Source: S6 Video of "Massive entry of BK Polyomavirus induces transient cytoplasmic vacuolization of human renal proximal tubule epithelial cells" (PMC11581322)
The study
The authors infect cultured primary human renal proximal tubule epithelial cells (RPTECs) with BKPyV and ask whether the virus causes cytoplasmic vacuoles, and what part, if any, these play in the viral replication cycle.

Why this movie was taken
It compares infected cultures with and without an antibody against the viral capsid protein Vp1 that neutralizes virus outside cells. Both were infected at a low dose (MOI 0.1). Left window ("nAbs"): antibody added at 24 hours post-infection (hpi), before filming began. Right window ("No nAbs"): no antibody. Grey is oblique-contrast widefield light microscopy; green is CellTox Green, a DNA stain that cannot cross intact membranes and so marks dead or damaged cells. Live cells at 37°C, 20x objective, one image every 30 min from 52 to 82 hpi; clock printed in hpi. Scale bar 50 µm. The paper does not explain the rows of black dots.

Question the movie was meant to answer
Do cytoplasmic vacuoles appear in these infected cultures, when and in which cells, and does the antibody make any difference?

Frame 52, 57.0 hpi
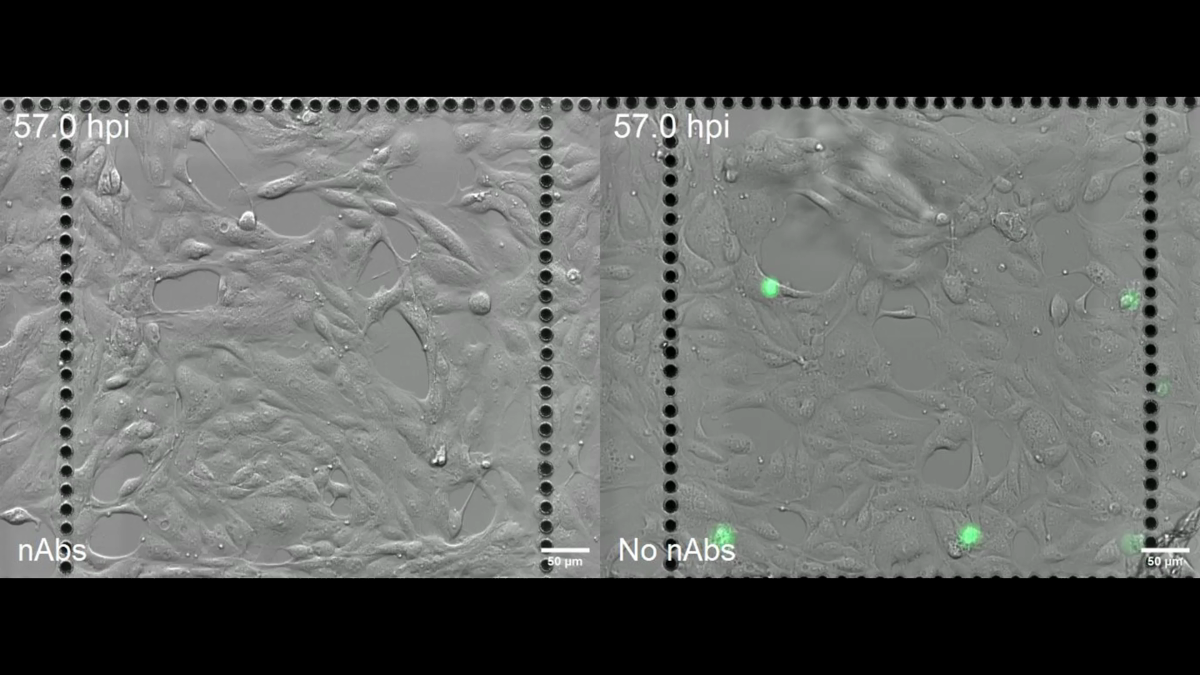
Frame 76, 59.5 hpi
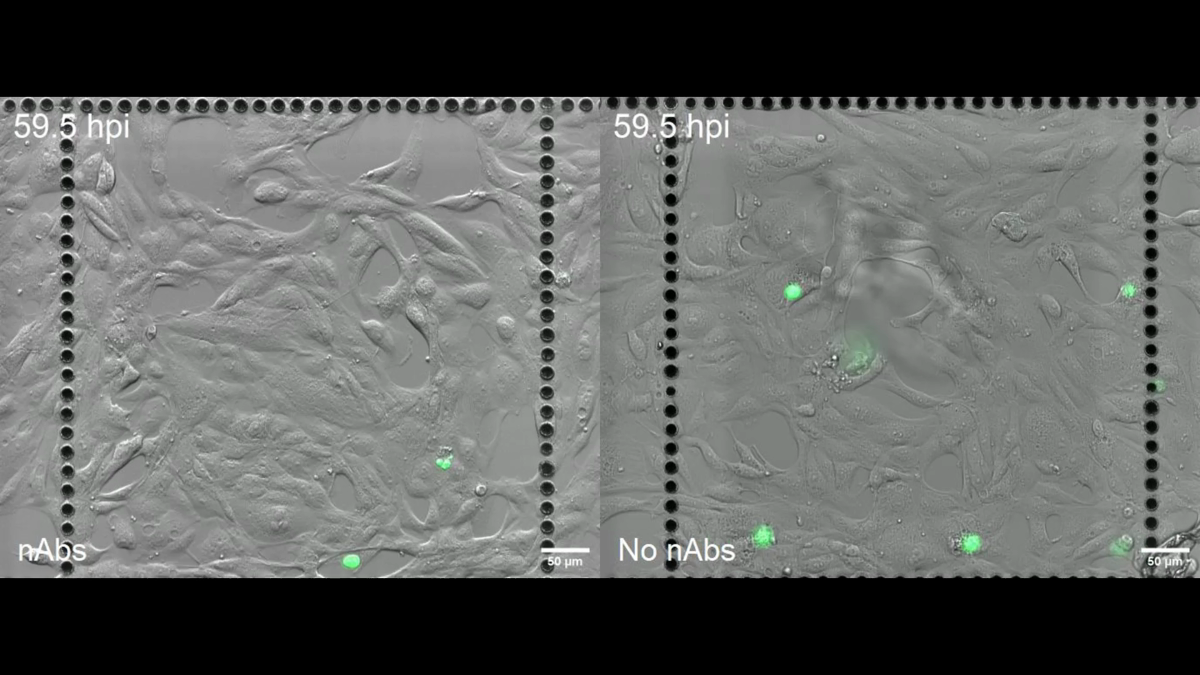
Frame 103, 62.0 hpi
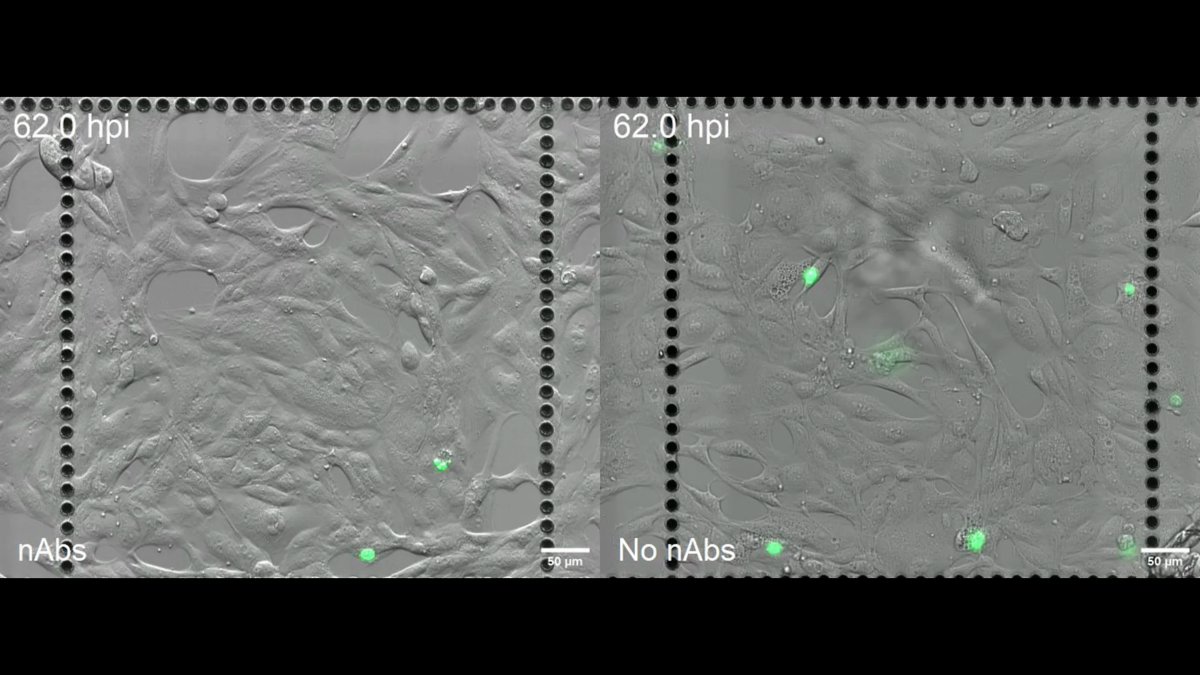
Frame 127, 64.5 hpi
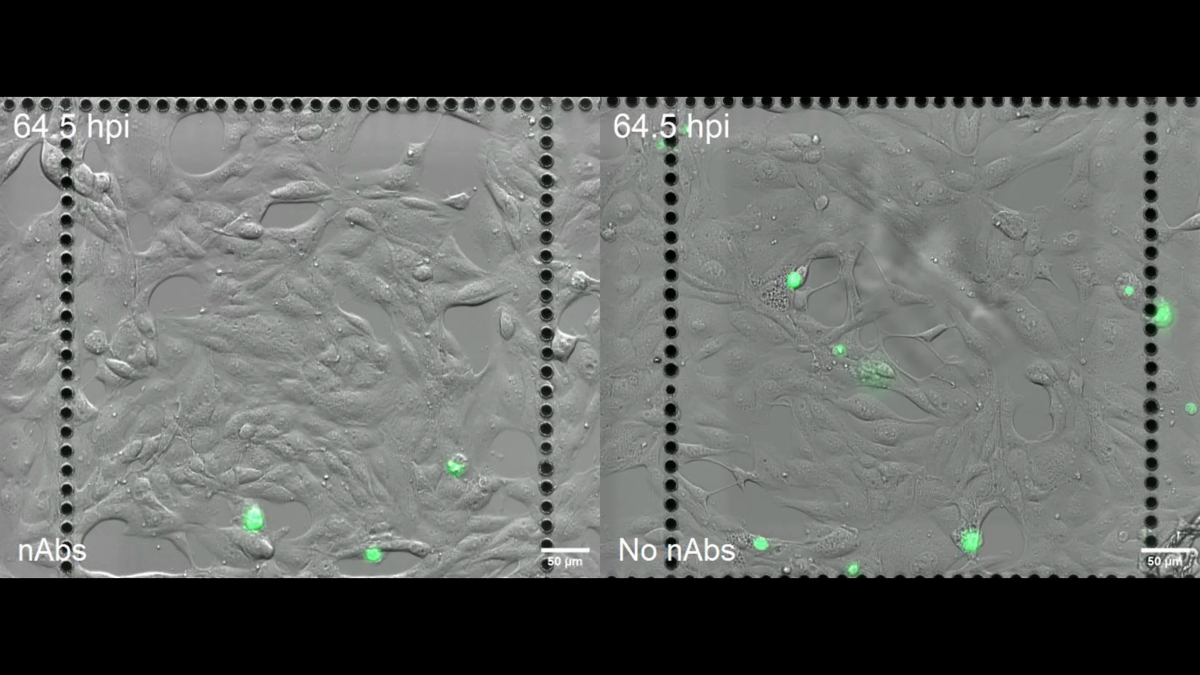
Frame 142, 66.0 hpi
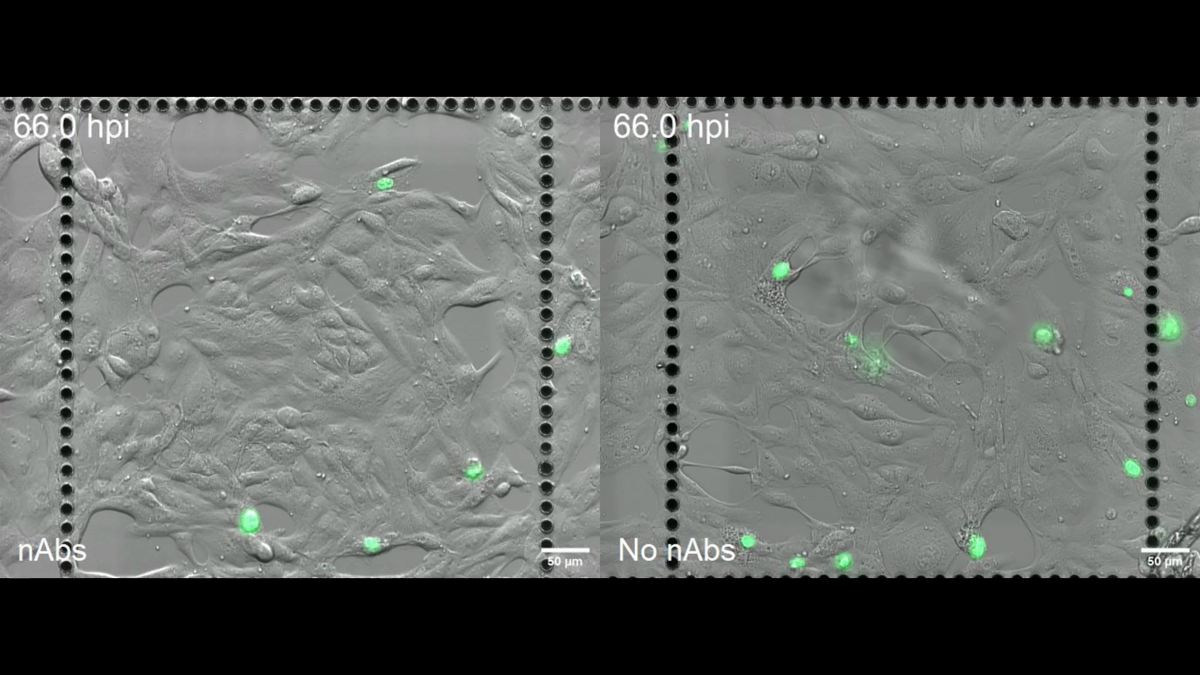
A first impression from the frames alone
Only some corpses get foamy neighbours, and those with a large nucleus at death seem to be the effective donors. Seen: two cells whose large oval nuclei stained at death have crowded vesicles beside them within a few hours, and the vesicles persist. The cell at the lower gap stains with a much smaller nucleus and gains no clear foam through 82.0 hpi (about 13 h), although it shares the same medium and has living neighbours. Known from other work: BKPyV enlarges nuclei late in infection. Inference: nuclear size at leakage may identify virus-loaded corpses, and small-nucleus deaths may be an internal control showing that a corpse alone is not enough. The sample is small, and the blebbing cell that died at 65.0 with a large nucleus has little foam beside it until late, so the rule is imperfect.

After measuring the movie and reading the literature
Nucleus size does not reliably predict foamy neighbours
In BK virus-infected kidney cultures, bubble-filled neighbours appeared beside 29 of 38 dead cells that could be scored, about as often beside small nuclei as large ones, so nuclear size did not reliably mark which dead cells affect their neighbours.

No corpse in these films was stained for virus, so the proposed cause, virus load read from nuclear size, cannot be tested directly. What can be tested is whether corpses with large nuclei more often gain foamy neighbours. They do not do so reliably.

The three examples are described nearly correctly. The lower-edge cell stains at 53.0 hpi with a large nucleus (331-359 µm2), and vesicles crowd beside it from about 56 hpi. The cell by the right dots stains at 65.0 and reaches 298 µm2; foam follows, although its neighbour already held a few vesicles an hour before. The gap cell is about half as large (168 µm2) and has no foam by 82.0.

Counting every scorable corpse removes the pattern. With nuclei masked and order shuffled, foam followed 5 of 7 large (at least 250 µm2) and 4 of 7 smaller corpses in this window, and 12 of 15 large and 17 of 23 smaller over three infected fields. Pooled correlations are near zero. Ranked within each movie, rho is 0.16 with an interval of -0.20 to 0.50, so a moderate effect is not excluded. The MOI 1 movie and isolated corpses in this window lean towards the rule and the MOI 0.1 movie leans against it, each resting on two or three no-foam corpses. Clear counterexamples are an isolated 194 µm2 corpse with foam within 2 h and a giant lobed nucleus without clear foam. There was one scorer, who had already seen the main movie.

A corpse alone is not enough in the mock field: 0 of 7 gained foam, against 29 of 38 in infected fields. With antibody, strong foam followed 0 of 12, against 5 of 14 without. Corpses in the antibody window were also smaller, so this comparison does not separate antibody from size. Mock corpses were smaller than MOI 0.1 corpses, but eight S3/S4 corpses with foam fall within the mock size range. The gap cell is not an internal control, because its infection status is unknown.

The best reading is the authors': neighbours vacuolize after taking up much progeny from a lysed cell (Figs 9, S9). They say 'typically' and report no per-corpse outcomes that I found; S8 Fig could not be opened. Enlarged nuclei in BKPyV infection are known. What remains is unexplained variation between corpses, whose cause these films do not show.

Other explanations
1. Large nucleus marks an effective donor: about 0.12 as a useful rule. For: R2, R8, R11 against R15; S3 and isolated-corpse trends above. Against: 12/15 large v 17/23 small with foam; R10 and R18 large without foam, S4-11 giant and lobed without clear foam; R14, R23, S4-17, S3-6, S3-7 small or moderate with strong foam.
2. Size partly separates infected-well from ordinary deaths: about 0.45. For: half-maximum median 164 µm2 in S4 v 69 in mock, p<0.001. Against: one mock field, shrunken or blebbing deaths, display scaling; 8 of the S3/S4 corpses with foam fall within the mock range of 66-207 µm2.
3. R15 was an uninfected or unproductive cell: about 0.5. For: compact, sharp-edged, in the mock range. Against: no viral stain; similar-sized S4-17 and S3-7 had foam.
4. Texture is corpse debris or focus change: about 0.05 for R2, R8, R14 (round vesicles in adjoining cytoplasm); higher for R10 and weak scores such as S4-9, S4-10.

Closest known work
PMC11581322 (source, opened): nearest. Same death followed by neighbour vacuoles, with mock and antibody controls; no per-corpse outcome or nuclear area found. PMC10491296 (opened in passages): BKPyV gives enlarged nuclei, vacuolization and decoy-like cells that transmit virus; does not link a corpse's nuclear size to its neighbours in those passages. PMC4807364 (abstract only): SV40 VP1-GM1 binding triggers vacuoles; different virus and receptor. PMC11598947 (abstract only): single-cell poliovirus donors differ in spread; no vacuoles or nuclear size. Left as new: only a per-corpse count (29/38 with foam) and a negative, underpowered test of size.

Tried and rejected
Automatic foam map: misses visible foam, biased near dots and in the antibody window; side check only. First-stained-frame area: unreliable since staining can be partial (R11 104 then 275 px), so first-hour maximum and 30% and 50% of peak were also tried. Cuts at 200, 250 µm2 and each movie's median: no significant difference. Isolated corpses only (over 60 µm): pooled AUC 0.42-0.51 for strong foam v none. Several comparisons were made without correction. R16 (split, drifting blob) and R24 (track left out of the masked set) are weak points; R22 left out, R19 unscored.

